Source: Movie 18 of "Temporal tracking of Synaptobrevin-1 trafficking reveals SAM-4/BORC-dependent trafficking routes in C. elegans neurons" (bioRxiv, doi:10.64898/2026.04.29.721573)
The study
The authors use the RUSH system in touch receptor neurons of living, anaesthetised L4 worms. The synaptic vesicle protein SNB-1, tagged with SBP and eGFP, is held in the endoplasmic reticulum by a streptavidin-KDEL hook until the worms are fed biotin, which releases it. The authors then follow where it goes.

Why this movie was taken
Synaptic vesicle proteins can pass through the plasma membrane and be taken up again, so the authors used unc-11(e47) mutants (AP180), in which endocytosis from the plasma membrane is impaired. This is the cell body of a PLM neuron 45 min after biotin feeding began. Green is SNB-1::SBP::eGFP; magenta is the lysosomal protein CTNS-1::mCherry; overlapping signal looks white. Single merged view of a very small field (35 by 32 pixels). The two colours were taken one after the other on a spinning-disk microscope, at 3.2 frames per second; playback is 10 frames per second. Scale bar 1 µm. No clock is described.

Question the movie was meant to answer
When endocytosis is impaired, where is the released SNB-1 in the cell body at this time, and how do its moving compartments relate to those carrying CTNS-1?

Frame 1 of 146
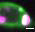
The PLM touch neuron makes the vesicle SNARE SNB-1 in its cell body, where new protein passes from ER through Golgi into carriers bound for the axon. Some synaptic vesicle proteins may first visit the plasma membrane and be taken up again. AP180/UNC-11 helps clathrin coats retrieve SNB-1, and in other work unc-11 mutants accumulate synaptic vesicle proteins on the plasma membrane (PMC12893657). Biotin has freed the hooked SNB-1 from the ER, so the movie asks where it goes when retrieval is impaired, and whether it still reaches compartments carrying the lysosomal protein CTNS-1.

At 45 minutes, much of the SNB-1 forms a nearly continuous rim around a dim interior, possibly the nucleus. The rim's two sides lie about 2.4 µm apart and each is 0.5-0.7 µm thick, wider than one membrane should look. SNB-1 stranded at the surface would fit, but the study's wild-type cell before biotin, with SNB-1 still held in the ER, shows a similar ring around its nucleus, so the rim could be perinuclear ER, surface or both. A compact spot against the rim is bright in SNB-1 and also carries CTNS-1 above the rim's level. Next to it, at the end of the cell body, a structure about 1 µm across carries both proteins strongly; it may be one lysosome-related organelle or a cluster. Another CTNS-1 compartment, near the opposite rim, holds little SNB-1, so the two proteins share only some compartments.

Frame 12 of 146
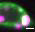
A compartment carrying CTNS-1 now travels through the cell body, probably pulled by motors along microtubules. It first shows as a pale patch where the rim passes the CTNS-1 compartment opposite the SNB-1 spot. It then runs along the rim toward the large double-labelled structure, covering roughly 1.5 µm in about 1.6 s. A directed run near 1 µm/s is too fast and straight for diffusion of an organelle this size. The CTNS-1 compartment looks smaller afterwards, so the carrier may have split from it, but it could equally have been sitting alongside.

The carrier holds little SNB-1. It looks pale because it crosses the SNB-1-rich rim, but it adds only a slight SNB-1 rise as it passes, proportionally no more than the SNB-1-poor compartment behind it. Late in the run the carrier travels about 0.25 µm outside the rim's brightest line. An internal carrier could not lie outside the plasma membrane at the same depth, so the rim here is probably not surface SNB-1 alone, although carrier and rim could lie at different depths. The rim, the SNB-1 spot and the large structure stay in place, so most SNB-1 here is not moving in carriers.

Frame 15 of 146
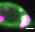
The CTNS-1 carrier reaches the large double-labelled structure and stops there, as a lysosome-related organelle would when it docks with a partner. It advances about 0.3 µm in the first 0.3 s, close to its earlier speed, then slows as the two make contact. By the end, about 0.9 s after the last note, it forms a continuous extension on the structure's flank beside the rim. This could be tethering, a brief contact or the start of fusion. The extension is still recognisable, so complete merging is not shown, and contents could mix without the blurred outlines revealing it.

As the carrier slows, its CTNS-1-rich signal turns paler, so SNB-1 and CTNS-1 overlap more. Because it brought little SNB-1 with it, this is most simply blur from the bright double-labelled neighbour, though SNB-1 passing into it cannot be excluded. The SNB-1 rim and spot hold their positions.

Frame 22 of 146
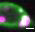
The CTNS-1 carrier stays attached to the large double-labelled structure for the next 2 s or so, making a brief collision less likely. It persists as a bulge on the structure's flank, with CTNS-1 strongest at its tip, so tethering or partial fusion both remain possible. The structure probably contains several closely packed compartments: CTNS-1 dominates both the bulge and the outer side while SNB-1 is strong between them, a pattern that a simple shift between channels would not produce. The balance at the outer upper edge fluctuates, so it does not show SNB-1 arriving.

The CTNS-1-rich compartment opposite wavers within about 0.1 µm and then jumps roughly 0.1 µm into the cell body in the last 0.3 s, which is too small and abrupt to distinguish motor pulling from jitter. Because the field edge cuts it off, its earlier apparent shrinkage is poor evidence that the carrier split from it. It still holds little SNB-1, while the SNB-1 rim and spot persist, so released protein shows no visible net shift toward lysosomal compartments.

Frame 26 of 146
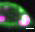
The docked CTNS-1 carrier remains with the large double-labelled structure, now more than 3 s after it arrived, so the two are probably held by a tether or partly fused. Its CTNS-1-rich tip still stands out on the flank and varies in prominence without steadily shrinking or pulling away; full merger is therefore still not shown.

The CTNS-1-rich compartment opposite stops advancing: it slips back by about a pixel (roughly 0.1 µm) and then wavers there. The slow inward creep in the previous note therefore looks more like confined jitter of an anchored organelle than sustained motor pulling. A dimmer patch just inside the rim on the SNB-1 spot's side carries weak CTNS-1 beside some SNB-1 and also stays put, perhaps a small or out-of-focus compartment.

The SNB-1 rim and spot persist. Over this 1.25 s no new carrier clearly leaves the rim, consistent with slow retrieval from the surface, though far too short to test it.

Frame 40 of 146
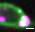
The compartments largely keep their arrangement for about 4 s, although the opposite CTNS-1 compartment edges 0.1-0.2 µm inward over about a second and then settles. What moves at the end is probably the animal, not the SNB-1. The rim on the spot's side, the SNB-1 spot and the SNB-1 inside the large structure all step together by roughly 0.15-0.2 µm within a single 0.3 s interval. Motors or endocytosis would not displace a rim and internal pools in unison. CTNS-1 in the large structure makes a smaller shift of about 0.1 µm the same way one frame earlier, as expected if the worm twitched between the two sequential exposures, with SNB-1 recorded first.

That mismatch also explains why the docked carrier suddenly looks richer in SNB-1 while CTNS-1 stands out more on the structure's outer side, so neither change shows cargo transfer or sorting. Before the step, the carrier's CTNS-1-rich tip was still distinguishable on the flank. It has now stayed attached for about 8 s, which favours stable tethering or partial fusion, with full merger still unproven. The SNB-1 rim persists, with no carrier clearly leaving it.

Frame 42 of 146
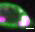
The SNB-1 pools spring back together within about 0.6 s, supporting a brief twitch or other whole-cell displacement rather than membrane traffic. The curved end of the rim, the SNB-1 spot and the SNB-1 in the large structure all return toward the cell's end by roughly 0.15 µm, most of it in the first 0.3 s, while CTNS-1 barely moves. Endocytosis would not carry surface and internal pools out and back in step.

As the two signals realign, SNB-1 again overlaps CTNS-1 over the structure's outer upper part, and the docked carrier's CTNS-1-rich tip reappears on the flank. The carrier therefore did not gain lasting SNB-1 during the step, and after more than 8 s the two compartments still have not visibly merged. The SNB-1 spot looks slightly dimmer and drawn out along the rim, which may be only a small focus change. The peripheral SNB-1 persists, with no carrier seen leaving it.

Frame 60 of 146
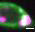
The lysosomal compartments and the SNB-1 rim keep their arrangement for most of these 5.6 s, which fits a stable SNB-1 population rather than one clearing quickly into CTNS-1 compartments. The SNB-1 spot is compact again within about 1 s, so its earlier dimming was probably a focus change, not loss of cargo. The docked carrier keeps its CTNS-1-rich tip until near the end. It has now stayed attached for about 14 s, which favours a tether or partial fusion over a chance encounter.

In the last 0.3 s the carrier's tip draws in by about 0.05 µm and CTNS-1 in the large structure extends slightly toward the cell's end, while the SNB-1 spot and the opposite CTNS-1 compartment stay put. A small rotation within the structure or slight motion between the sequential exposures would both do this, and neither amounts to sorting or fusion. No carrier clearly leaves the rim.

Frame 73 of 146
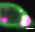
The docked CTNS-1 carrier draws in closer to the large double-labelled structure, after about 18 s of contact. Its CTNS-1-rich tip still projects at first, but over roughly the last second the bulge shortens by about 0.1 µm and turns paler. Progressive fusion could do this, but so could the carrier rolling against its partner or tilting out of focus. A pale remnant persists, so full merger remains unproven. SNB-1 exposed on the structure's inner upper side is overlapped by CTNS-1 again over about 1.5 s, so that exposure was no lasting separation of the two proteins.

The CTNS-1-rich compartment opposite holds its place until the last 0.3 s, then moves about 0.2 µm toward the cell's end and nearer the adjacent rim. The SNB-1 spot and large structure do not follow, so the organelle probably moved by itself, by motor pulling or a shift on a loose tether. The SNB-1 rim shows no clear loss.

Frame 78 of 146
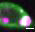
The docked CTNS-1 carrier is still a distinct compartment, because its CTNS-1-rich tip projects slightly farther from the large structure's flank again, by less than 0.1 µm, within 1.6 s. The shortening described in the last note was therefore reversible. The carrier probably rocks against its partner on a tether or narrow attachment, or tilts in and out of focus, rather than fusing steadily.

The opposite CTNS-1 compartment completes an independent step: it advances nearly 0.1 µm more toward the cell's end in the first second and then holds, about 0.27 µm from where it began. The SNB-1 spot shifts by less than 0.1 µm over the same time, so a displacement of the whole cell cannot account for it. Motor pulling or release from a tether could. It still carries little SNB-1.

Meanwhile the large structure tilts slightly, its SNB-1 and CTNS-1 both leaning toward the cell's end at the top. This looks like local rotation rather than new SNB-1 arriving. The peripheral SNB-1 persists with no carrier clearly leaving it.

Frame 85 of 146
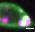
The docked CTNS-1 carrier remains a separate compartment held against the large double-labelled structure, now about 22 s after arrival. Its bulge pales for roughly 0.6 s without measurably shortening, then projects about 0.1 µm farther and closer to the adjacent rim, with a clearer notch on its inner side. Renewed projection after paling supports movement on a tether or narrow attachment over steady fusion, though tilting through focus could contribute.

The structure's components also begin to part: by the end, SNB-1 extends about 0.1 µm farther beyond CTNS-1 on the inner upper side than it did at the start. A small shift between the sequential exposures could contribute, so this is not yet sorting.

The opposite CTNS-1 compartment slips back by no more than about 0.05 µm and so keeps most of its recent advance. That fits a step to a new holding place better than jitter around one anchor.

The SNB-1 spot dims and elongates slightly, as it did before recovering earlier, and the SNB-1 rim persists with no carrier clearly leaving it.

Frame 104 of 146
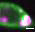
The large double-labelled structure now behaves more like a cluster of separate compartments than one mixed organelle. SNB-1 extends progressively farther beyond CTNS-1 along its inner upper side, the gap between their edges growing from about 0.3 to 0.45 µm over 6 s, with CTNS-1 shifted toward the outer and lower sides. Earlier exposures were smaller and reversed within a second or two. This sustained one, with the SNB-1 spot nearly still and the opposite CTNS-1 compartment not following, favours local rearrangement, perhaps CTNS-1 compartments rolling off an SNB-1-rich neighbour. Motion between exposures could still add to it.

The docked CTNS-1 carrier, about 28 s after arrival, slides lower and draws in by 0.15-0.2 µm. Its CTNS-1-rich tip persists, so tight apposition or partial fusion is possible but full mixing is not shown.

The opposite compartment stays in its new place. The SNB-1 spot is compact again and partly recovers its brightness, so its latest dimming was not simple cargo loss, and the SNB-1 rim persists without a carrier clearly leaving it.

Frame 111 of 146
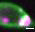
The large double-labelled structure keeps reorganising, and its two proteins change places over about 2 s, as expected of a cluster of compartments sliding or rolling past one another. SNB-1 becomes weaker relative to CTNS-1 along the lower outer side, while on the docked carrier's inner flank the SNB-1 edge advances about 0.2 µm and the flank turns from CTNS-1-rich to strongly double-labelled. The SNB-1 spot moves by less than 0.1 µm, so a whole-cell twitch like the earlier one does not readily explain this.

About 30 s after arrival, the carrier's CTNS-1-rich tip is no longer distinct. Fusion could have mixed in SNB-1, but an SNB-1-containing neighbour moving over the carrier would look the same, and the tip has returned after fading before. SNB-1 stays exposed on the inner upper side, its margin beyond CTNS-1 narrowing only slightly, so the cluster's parts remain separate there.

The opposite CTNS-1 compartment still holds little SNB-1 and begins to move inward in the last fraction of a second. The SNB-1 rim persists, so this is redistribution within the cluster rather than visible delivery from the surface.

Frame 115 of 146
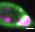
A compartment carrying SNB-1 and CTNS-1 is now drawn out of the cluster, along the nearby rim toward the cell interior. Its leading edge advances about 0.3 µm in 1.25 s. Motor pulling is probable, on either a separate organelle leaving or a tubule stretching from the cluster. A CTNS-1-containing bridge still joins it to the cluster, so neither detachment nor fission is shown.

The compartment looks SNB-1-rich because it lies on the SNB-1-bright rim, but CTNS-1 is raised in it too, and the two signals advance together without a clear leader. It occupies the docked carrier's place, yet it holds far more SNB-1 relative to CTNS-1 than that carrier did on its inbound run. Either a double-labelled neighbour has emerged or the carrier has gained SNB-1 while docked; the frames do not decide.

The opposite CTNS-1 compartment moves 0.2-0.3 µm toward the cluster, fastest at first. The still SNB-1 spot and these converging movements argue against whole-cell drift. The SNB-1 rim persists.

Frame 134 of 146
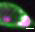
The double-labelled compartment all but leaves the cluster, then snaps back, so its outward movement was a reversible excursion rather than export. It advances another 0.25 µm or so along the rim within about 0.9 s and becomes a round body, separated from the cluster by a clear dip in SNB-1 but only a partial dip in CTNS-1. In the next 0.3 s it recoils about 0.2 µm and afterwards stays on the cluster as a short projection. Recoil this fast suggests a motor losing its hold on something under elastic tension, such as a stretched tubule or tether, and the residual CTNS-1 signal between them is compatible with such a link.

The body carries both proteins: above the rim it adds at least as much displayed CTNS-1 as SNB-1. Other CTNS-1 stays behind on the cluster's inner flank, so the original docked carrier may still be there. Between about 3 and 4 s after the interval begins that flank abruptly disappears; the compartment probably slid over or behind its neighbour, though fusion remains possible.

The opposite CTNS-1 compartment holds its place within about 0.1 µm. In the last 0.3 s the SNB-1 spot dims and shifts about 0.1 µm along the rim toward the cluster. The SNB-1 rim persists.

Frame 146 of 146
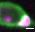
The SNB-1 spot, still against the rim for most of the movie, slides along it toward the cluster and then disappears. It moves roughly another 0.25 µm within about 1 s, its weaker CTNS-1 signal going with it, so this is a compartment moving rather than SNB-1 spreading in a membrane. It rests there, dimmer, for about another second and then falls to the level of the rim within one 0.3 s interval, not returning in the last 1.25 s. The rim and cluster stay equally sharp, so a whole-cell focus change is unlikely. The compartment may have slipped out of the plane, joined the cluster or spilled its SNB-1 into another membrane; the movie does not show which.

The double-labelled projection stays docked on the cluster for these 3.75 s, so its excursion led to renewed contact rather than export. In the last 0.6 s its boundary with the cluster fills in, by sliding together or fusion.

The opposite CTNS-1 compartment jitters, has dimmed since it moved inward, and still holds little SNB-1. Over the roughly 46 s movie, a stable SNB-1 rim persists beside a dynamic cluster shared with CTNS-1. SNB-1 is therefore present with CTNS-1 despite impaired endocytosis, perhaps directly from the Golgi or by residual uptake, but the movie shows neither route.

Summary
SNB-1 released from the ER passes through the Golgi into post-Golgi traffic, and some may cross the plasma membrane. Without AP180, its retrieval should be poor. Throughout these 45 s, SNB-1 forms a rim around a dim interior, possibly the nucleus, while a cluster at the cell's end carries SNB-1 and CTNS-1.

At about 2–3.5 s, a CTNS-1 carrier with little SNB-1 runs along the rim at roughly 1 µm/s, probably motor-driven, and it docks on the cluster by 4.4 s. It then shifts against the cluster for nearly 30 s without demonstrable fusion. At about 12 s, SNB-1 pools step and recoil together, so the cell probably twitched. From about 24 s the cluster's SNB-1 and CTNS-1 parts gradually separate. At 35–36.5 s a compartment carrying both proteins pulls out, then snaps back within about 0.3 s and stays docked.

The opposite CTNS-1 compartment moves inward in two independent steps of nearly 0.3 µm, at about 22–24 s and 34–36 s, without reversing much of either. From about 41.5 s the SNB-1 spot slides roughly 0.4 µm along the rim toward the cluster, and it vanishes at 44 s.

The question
The movie answers partly. Much of the SNB-1 is in the rim from frame 1 to frame 146; one side dims modestly while the other does not, and no carrier is seen budding from it. The rim cannot be taken as surface. The study's wild-type cell before biotin and its unc-11 cell at 20 min show a similar perinuclear ring, each side here is 0.5–0.7 µm thick, and the inbound carrier passes outside its brightest line. Surface SNB-1, perinuclear ER and thin cytoplasm could all contribute.

SNB-1's relation to CTNS-1 is mixed. They overlap in the cluster (frames 1, 26, 73), in the rim-side spot and in the excursion body (frames 115–119), while the opposite compartment and the inbound carrier (frames 8–12) are CTNS-1-rich with little SNB-1. In wild-type PLM processes, other work found that nearly all moving CTNS-1 compartments carry the synaptic vesicle protein SNG-1 (PMC11081264), so shared compartments do not depend on this mutation. The movie does not show how SNB-1 reached them.

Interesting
1. The CTNS-1 carrier docks and shifts for nearly 30 s. Tethering could hold lysosome-related organelles together before, or instead of, fusion. Long contact is fairly certain; a tether is a guess. Simultaneous two-colour super-resolution imaging, a photoconvertible CTNS-1 to detect mixing, and HOPS mutants would test it.

2. A double-labelled compartment nearly leaves the cluster, then recoils about 0.2 µm in 0.3 s. This could be an aborted departure of a compartment carrying vesicle and lysosomal proteins, or a stretched tubule springing back. The excursion is clear, its identity unknown. Labelling Golgi, RAB-3 and endosomes, and repeating in unc-104/KIF1A and dynein mutants, would help.

3. The SNB-1 spot, which also carries CTNS-1, sits against the rim for about 41 s, slides toward the cluster and disappears. Leaving the focal plane, joining the cluster or fusing with another membrane are all possible; the slide is clear, the ending is not. Golgi and clathrin markers, fast z-stacks, and pH-sensitive SNB-1 to separate surface from acidic pools would distinguish these.

